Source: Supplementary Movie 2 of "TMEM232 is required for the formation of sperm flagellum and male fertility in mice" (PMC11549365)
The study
The authors delete part of the Tmem232 gene in mice with CRISPR-Cas9 and compare the sperm and testes of knockout (Tmem232-/-) and wild-type (Tmem232+/+) males, to find out what this testis-enriched protein does.

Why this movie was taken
It is one of a pair (Movies 1 and 2), one per genotype, that goes with the computer-assisted sperm analysis. The frames carry no genotype label and the text does not clearly say which movie is which; this one is probably the knockout, but that is unsure. For the sperm assays, the caudal epididymis of 8 to 10-week-old males was cut in PBS and kept for 30 min at 37 °C under 5% CO2 so that sperm could swim out. The movie is a single grey transmitted-light field with no visible fluorescent marker. No clock or scale bar is printed, and the frame interval and real duration are not given.

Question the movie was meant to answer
Do sperm of this genotype move, and if so, how, and do they make forward progress?

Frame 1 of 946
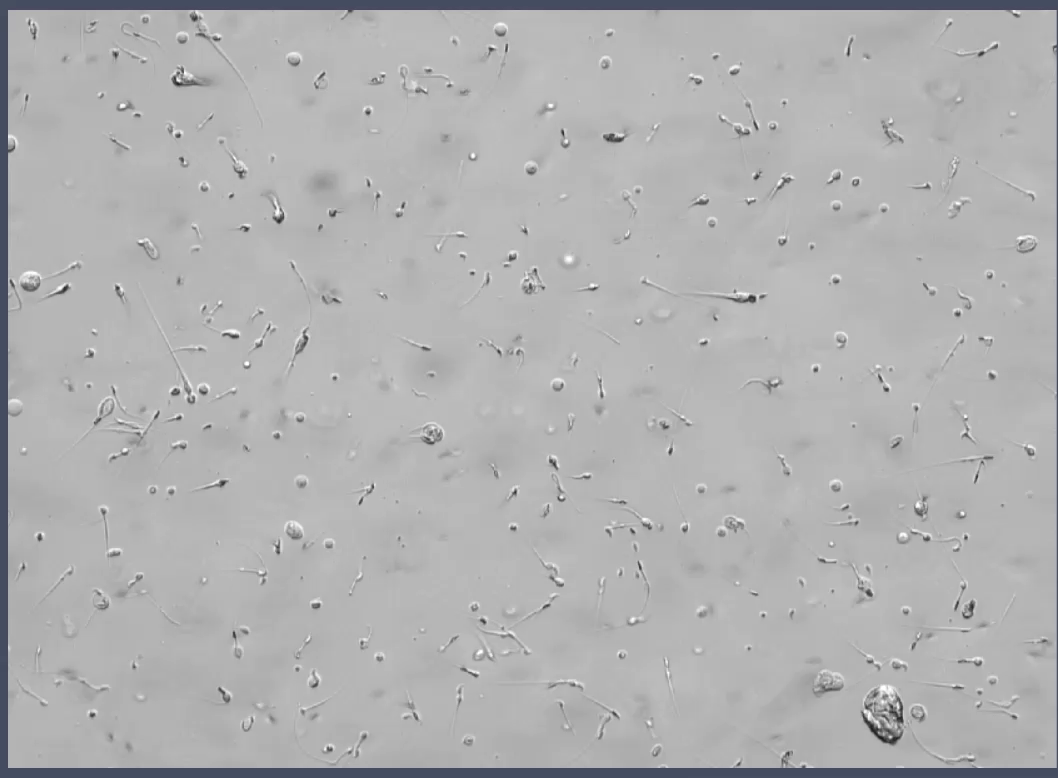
A mouse sperm is a hook-shaped head driven by one long flagellum. In the flagellum, axonemal dyneins hydrolyse ATP to slide microtubule doublets, and structural restraints turn that sliding into bends. Mitochondria wrap the midpiece, while glycolysis along the principal piece supplies much of the ATP. Sperm are held quiescent in the cauda epididymis; on release and dilution, normal sperm usually begin beating within minutes, and asymmetric or incomplete bends can make them circle or twitch without progressing. The movie asks whether sperm of this genotype, probably lacking TMEM232, can beat and turn that beat into travel.

After swim-out, this population looks abnormal in form. A few cells extend long, fairly straight tails, but many show only a short or faint flagellum, and others are sharply bent, looped or folded back near the head. Such folding could reflect a weak midpiece or axoneme, retained cytoplasm, or osmotic and handling stress; some short tails may simply leave the focal plane. Many small round bodies lie among them, probably shed cytoplasmic droplets, detached heads or immature germ cells, with larger clumps of cells or debris. A single frame cannot show beating, so motility remains open, and the shapes alone do not establish genotype.

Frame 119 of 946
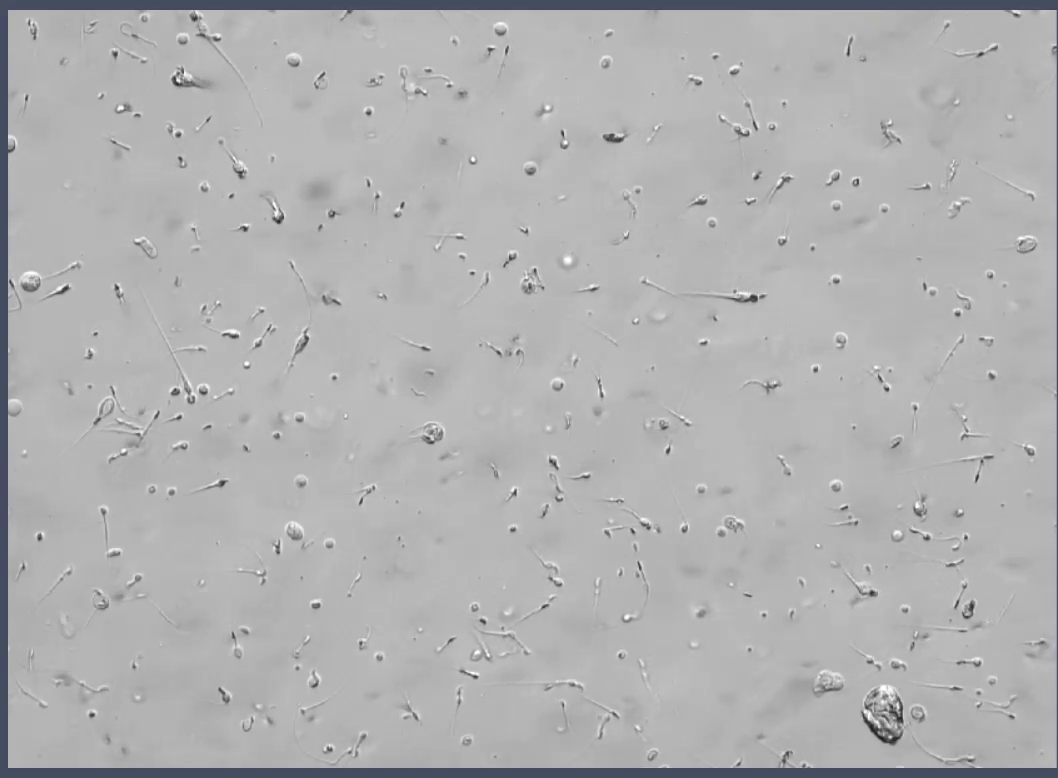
Nearly the whole population fails to swim, but at least one sperm has a working motor and makes steady headway. It leads with its head past the folded, clumped cell on the lower right, trailing a fine tail, and bends alternately to either side as it goes. It covers a little more than one sperm length at a nearly even pace, slowing only as it crosses the tail of a settled cell at the end. A loose sphere close by creeps the opposite way, so its own dynein-driven bending, not flow, propels it. The folded cell turns its head end just after the swimmer has gone by, probably nudged or tugged by the passing tail.

A second sperm, far off near the opposite lower corner, is held by its head while its midpiece flicks between two shapes: it beats without travelling. Almost every other sperm, including those with long straight tails, keeps its place and shape. Axonemes that cannot generate or pass along bends, dead cells or adhesion would look alike. PBS lacks the glucose that feeds glycolysis, but in an earlier Tmem232 study that used the same PBS swim-out, 82% of wild-type sperm were motile (PMC10296807), so the medium alone is a poor explanation.

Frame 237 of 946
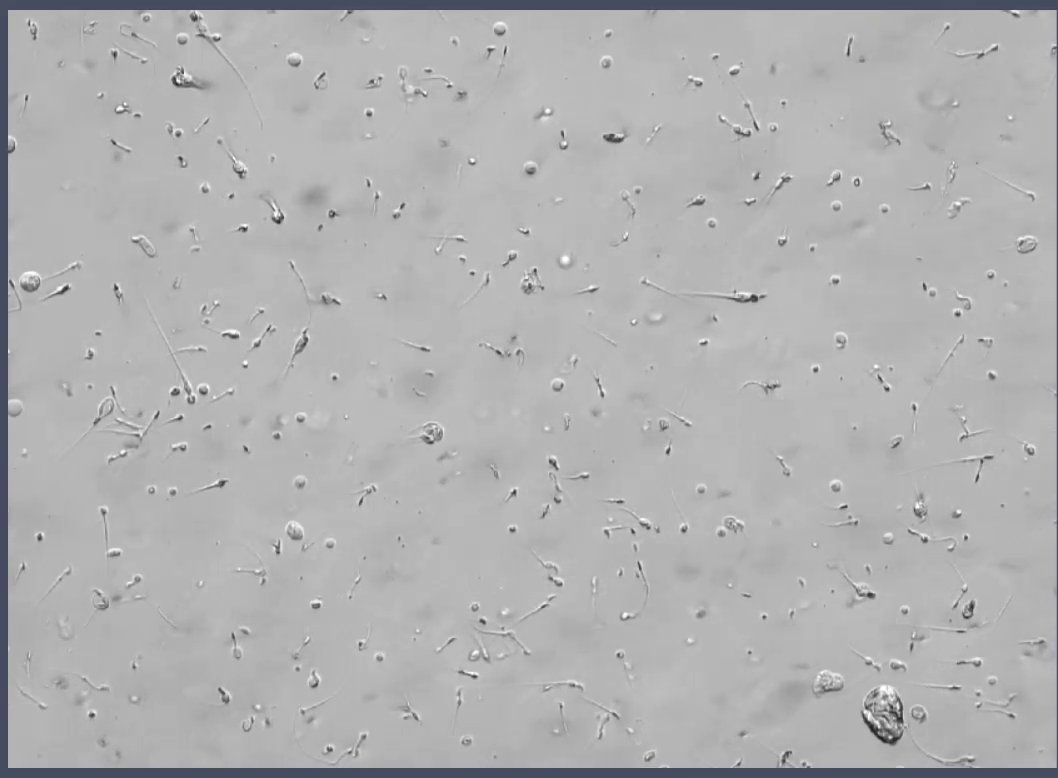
One sperm swims on while nearly all the others stay motionless. The swimmer that had passed the folded cell keeps bending from side to side, curves gently to its own left, covers about another sperm length and leaves head first across the nearby edge of the field before the interval ends. It therefore makes sustained forward progress, while the loose sphere near its route creeps the other way by about its own width.

In the rest, long flagella hold the same curve and looped and folded cells keep their shape, with no bend starting or travelling. The head-anchored sperm in the far lower corner is the telling contrast: it goes nowhere, yet its midpiece and tail keep flicking. Head adhesion alone thus leaves a live flagellum visibly beating here, as in tethered mouse sperm studied elsewhere (PMC8159377). The silent flagella more likely have a damaged axoneme, lack ATP or activating signals, or are dead, though a tail stuck along its whole length would look the same. A bent-tailed cell near the right edge has slowly swung its tail from level to slightly raised, far too slowly for a beat.

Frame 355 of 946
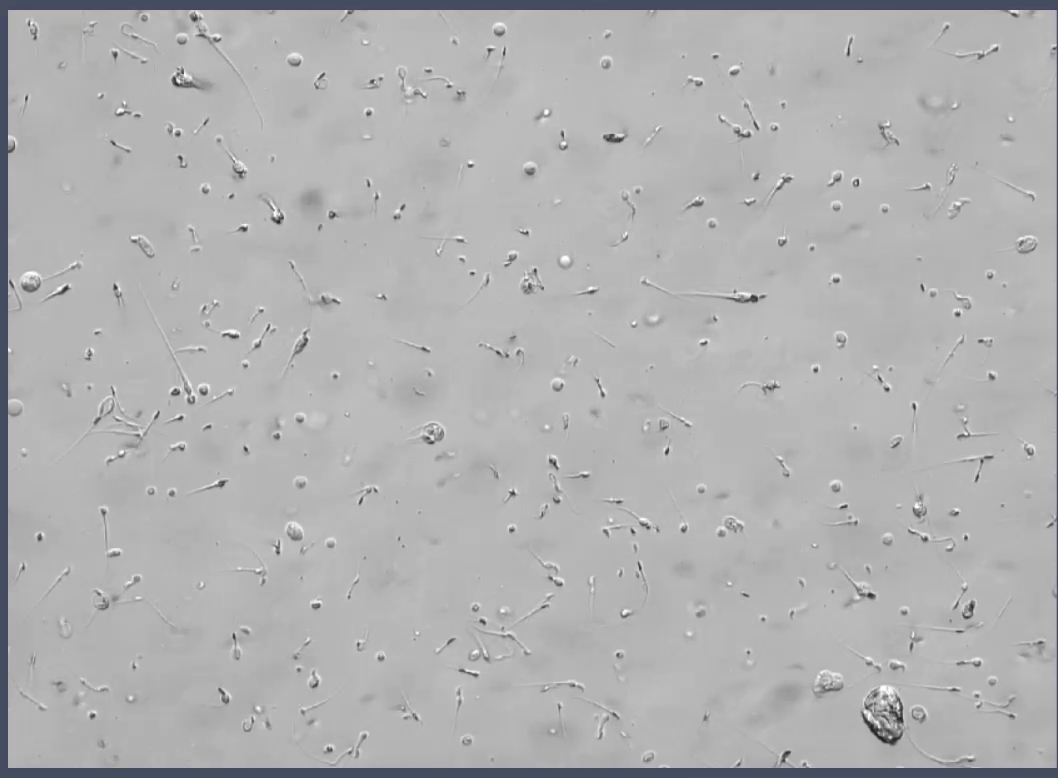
No sperm swims across the field in this interval, because the swimmer has left it and no other follows. The long flagella hold their bends and the folded and looped cells neither open nor tighten; a rigid axoneme, too little ATP or activation, or cell death could each explain this. The exception is the head-anchored sperm in the far lower corner, whose midpiece and tail keep flicking between two shapes, so at least one live axoneme remains in view and is prevented only from travelling.

The other movement is slight. A loose sperm head below the centre drifts slowly and turns end over end, in the same direction as the blurred suspended bodies, and a short cell near the centre changes its outline in place. Both look like passive tumbling in slowly moving fluid. Many fine tails sharpen together in a single step early in the interval, which is a refresh of the compressed video: some apparent tail shortness is lost picture detail, not biology.

The folded cell the swimmer passed is separate from the large compact clump nearer the bottom edge, and both are quiet.

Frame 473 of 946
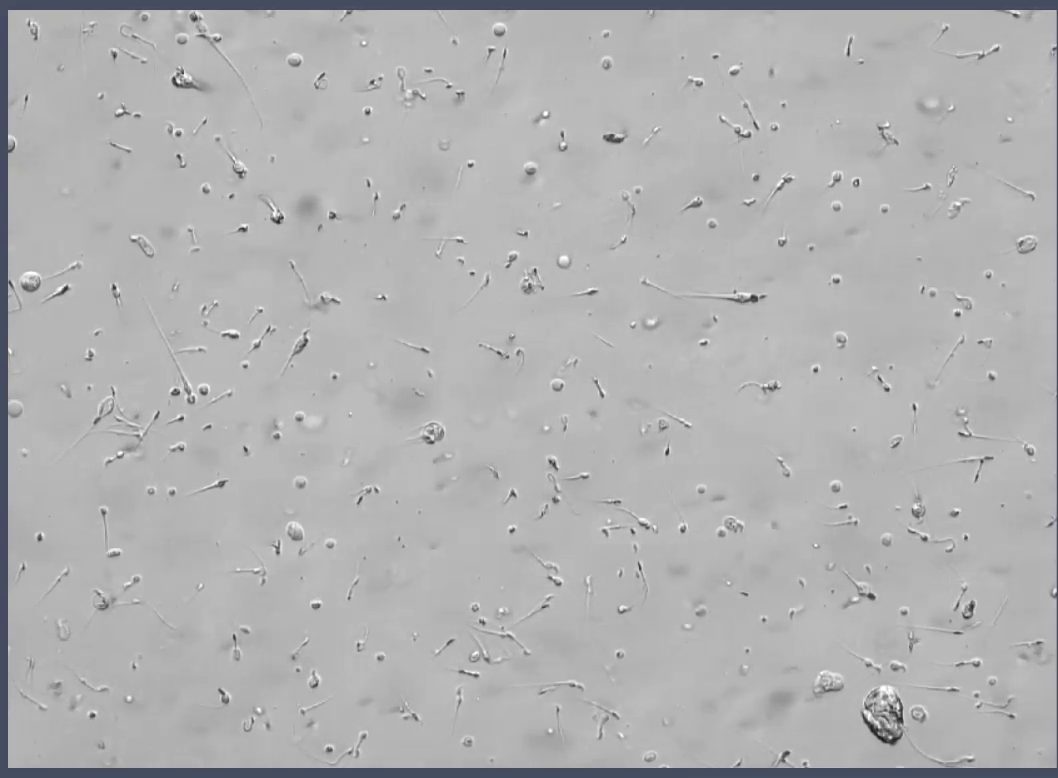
The sperm remain almost entirely immotile halfway through the movie, and none crosses the field. The long flagella keep their bends, and the folded and looped cells stay in place. Only the head-anchored sperm in the far lower corner still flicks its midpiece and tail, without moving its head.

The clearest other change is in the bent-tailed cell near the right edge. Its tail pivots slowly and smoothly from level to slightly downward, toward a neighbouring round body, and looks longer as more of it comes into view. The whole bent cell turns with it and no bend runs along the tail, so passive settling and turning fit better than dynein-driven bending. Elsewhere faint tails fade while their heads stay put, in step with the gradual loss of fine detail in the compressed video. For a short spell the suspended bodies jiggle to and fro, probably because the chamber was jarred.

Persistent stillness makes a brief pause between bouts of beating less likely for most cells. It still cannot distinguish a defective axoneme from lack of ATP, lack of activation, or death.

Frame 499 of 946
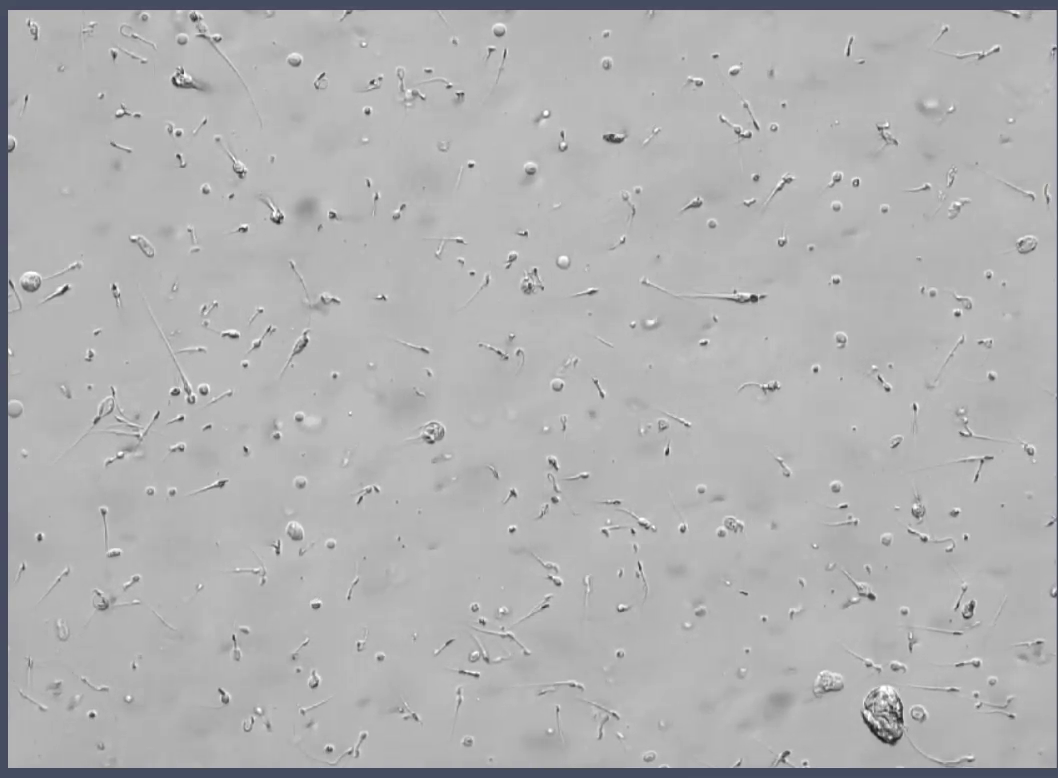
A live swimmer enters a field in which most sperm do not beat. Partway through the interval a thin, curved sperm comes in head first across the right edge and passes beside the head of a stationary straight-tailed cell. It advances by nearly the length of its own thick front part and changes from a kinked to a smoother curve on the way. Its neighbours keep their places and the suspended bodies barely move over the same frames, so it is swimming on its own dynein-driven bending, not being carried. Whether this is the earlier swimmer returning from beyond the edge cannot be told.

Elsewhere, the long flagella and the folded, looped and clustered cells in the centre keep their shapes, with no wave travelling along any tail. The head-anchored sperm in the far lower corner still flicks its tail. The bent tail near the right edge keeps almost the same angle, which fits a slow passive pivot.

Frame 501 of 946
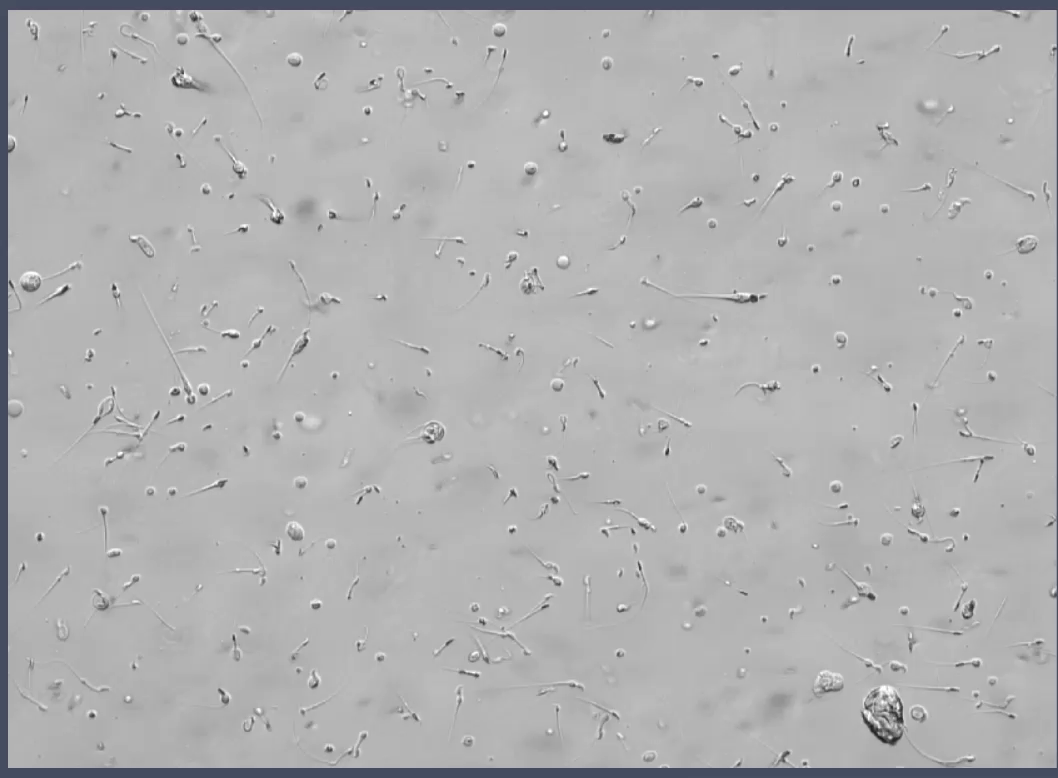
No sperm moves far over these two frames, but their flagella prove more complete than they looked. Thin distal tails emerge on many cells at once, including some in the centre and along the bottom, while their heads stay put. Dozens of independent axonemes would not extend together, so this is almost certainly a refresh of the compressed video. Some sperm that I described as short-tailed therefore do have a longer, thin principal piece. The defect, if there is one, looks more like failure to beat than widespread loss of the tail, although the folded and looped cells remain abnormal.

The swimmer at the right edge now shows the fine tail trailing behind its thick front part, as expected of a cell pushed forward by its flagellum. The head-anchored sperm in the far lower corner proves to have a long, arched tail of its own, so one of the beating cells that goes nowhere is not short-tailed. Weak bending in the faintest tails could still be missed, though sustained swimming would displace heads.

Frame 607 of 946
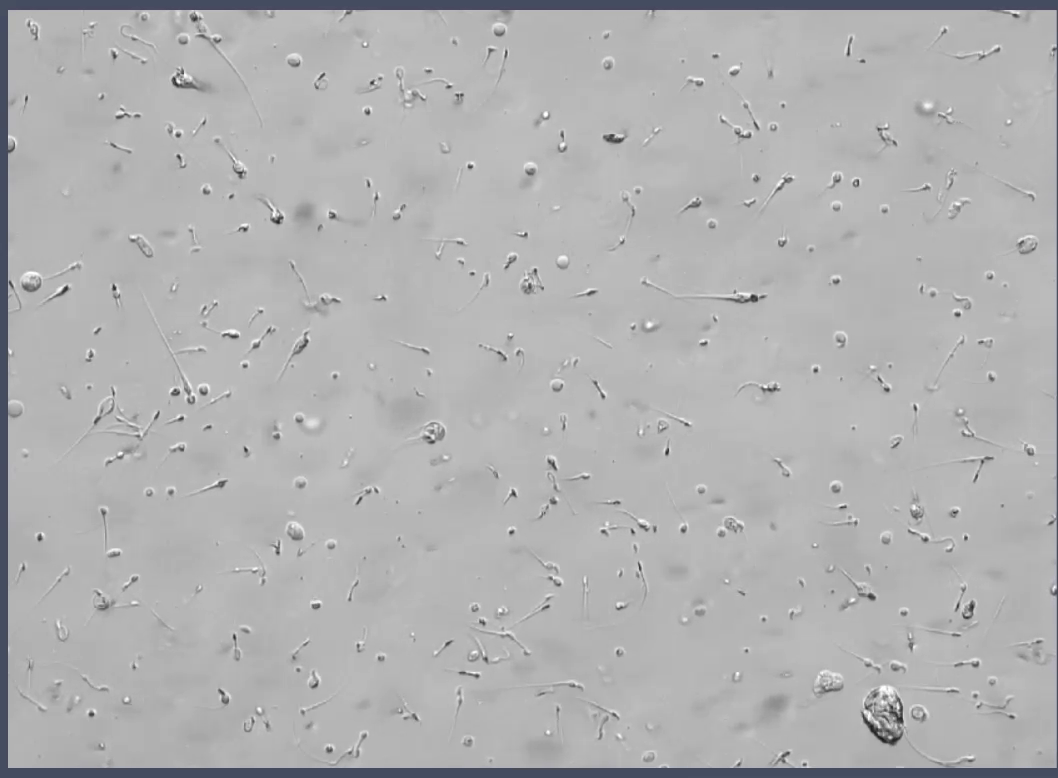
The newcomer swims on while the rest of the population stays still. From beside the straight-tailed cell it travels head first, away from the edge, for a little more than one sperm length and ends next to a blurred sphere toward the upper right. It bends alternately to the left and right, roughly one full swing per 40 frames, and leaves a slightly wavy path with its fine tail trailing. Its pace hardly varies and it is many times faster than the suspended bodies, so this is dynein-driven forward swimming. It gains about half its own length per swing, more than a single flagellar beat would usually give; the swing is probably a yaw or roll, or a faster beat missed between frames.

Among the rest, heads and long flagella hold their positions and curves. The head-anchored sperm in the far lower corner still flicks without advancing, and the bent tail near the right edge keeps tilting slowly. Motility is therefore confined to rare cells, but where it exists it can be progressive. Why most axonemes are inactive cannot be read from this view.

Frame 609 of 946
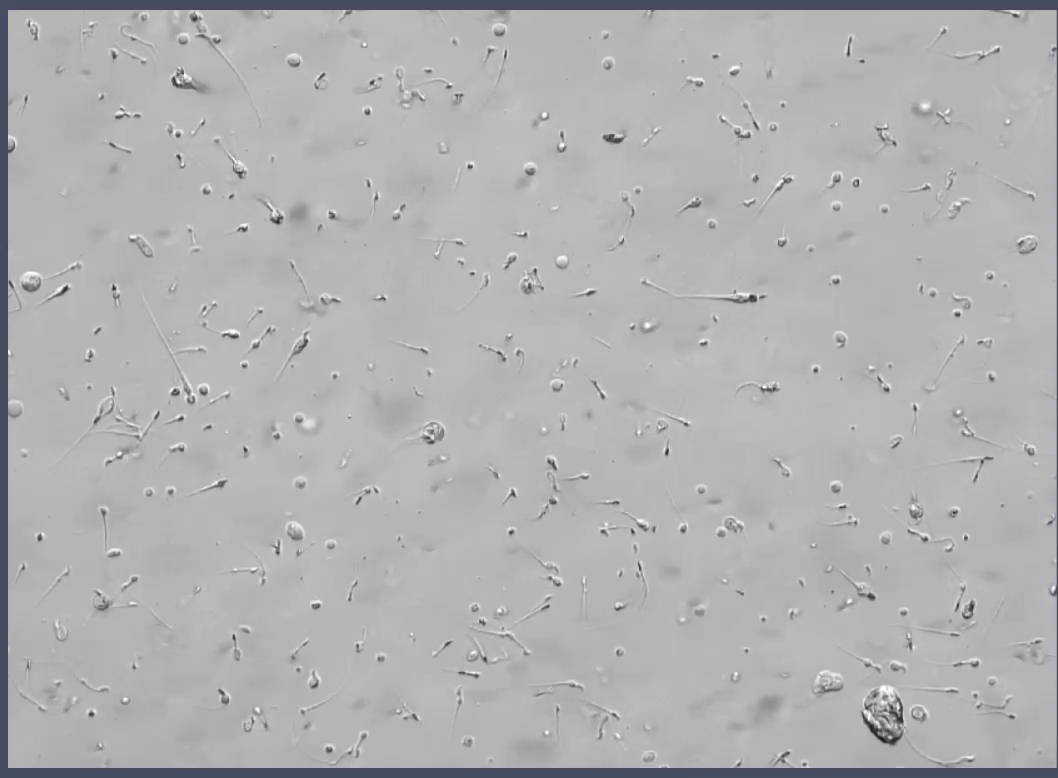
The settled sperm still do not beat. Over these two frames heads stay in place and tails keep their bends, and the swimmer, now beside the blurred sphere toward the upper right, has had time to move only a tiny fraction of its length.

The blurred bodies outside the focal plane all shift a little in the same direction, while the sharply focused sperm and round cells hardly do. That marks a jolt or a brief fluid movement at another depth, past cells that have settled on or stuck to the glass; two frames cannot show whether it continues. Such a single small step cannot account for the swimmer's long, head-first path with its tail trailing.

It does support adhesion or settling as a reason for fixed heads. Adhesion at the head alone would still leave a working flagellum free to lash, as the anchored sperm in the far lower corner does.

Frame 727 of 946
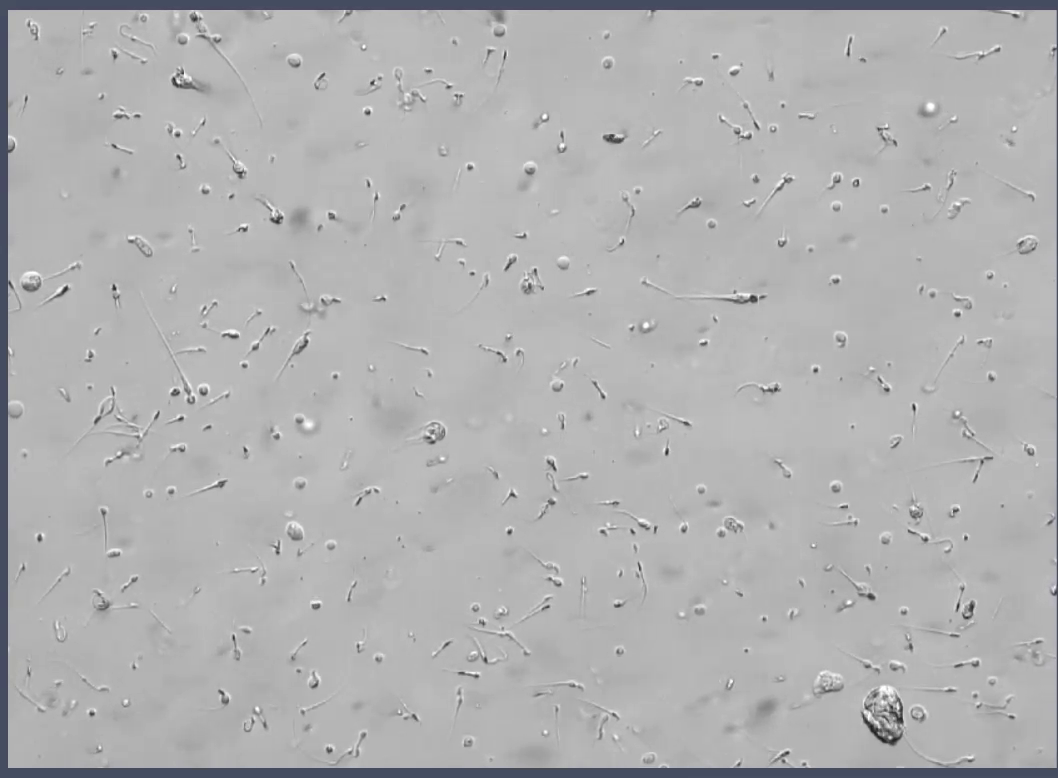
One sperm keeps swimming through an otherwise immotile population. The swimmer passes across the blurred sphere toward the upper right and goes on for about another one and a third sperm lengths, so the short cell now lying in open space there is this same sperm, further along. It still swings from side to side at about the same rhythm, keeps its pace and turns gradually to its own left, as the first swimmer did. In other work, mouse sperm that do not roll follow curved paths set by an asymmetric beat (PMC4354980), so some bias in the bend is plausible here.

In the centre, long flagella keep their bends and heads their places, and the anchored sperm in the far lower corner still flicks. The bent-tailed cell near the right edge goes on pivoting: its tail, which had pointed toward a neighbouring round body, now slopes more steeply toward the head of a straight-tailed cell. The swing is slow and one-directional over this interval, which fits passive turning better than a beat.

The suspended bodies jiggle briefly to and fro early on, then show only a slow creep, far too slow to carry the swimmer.

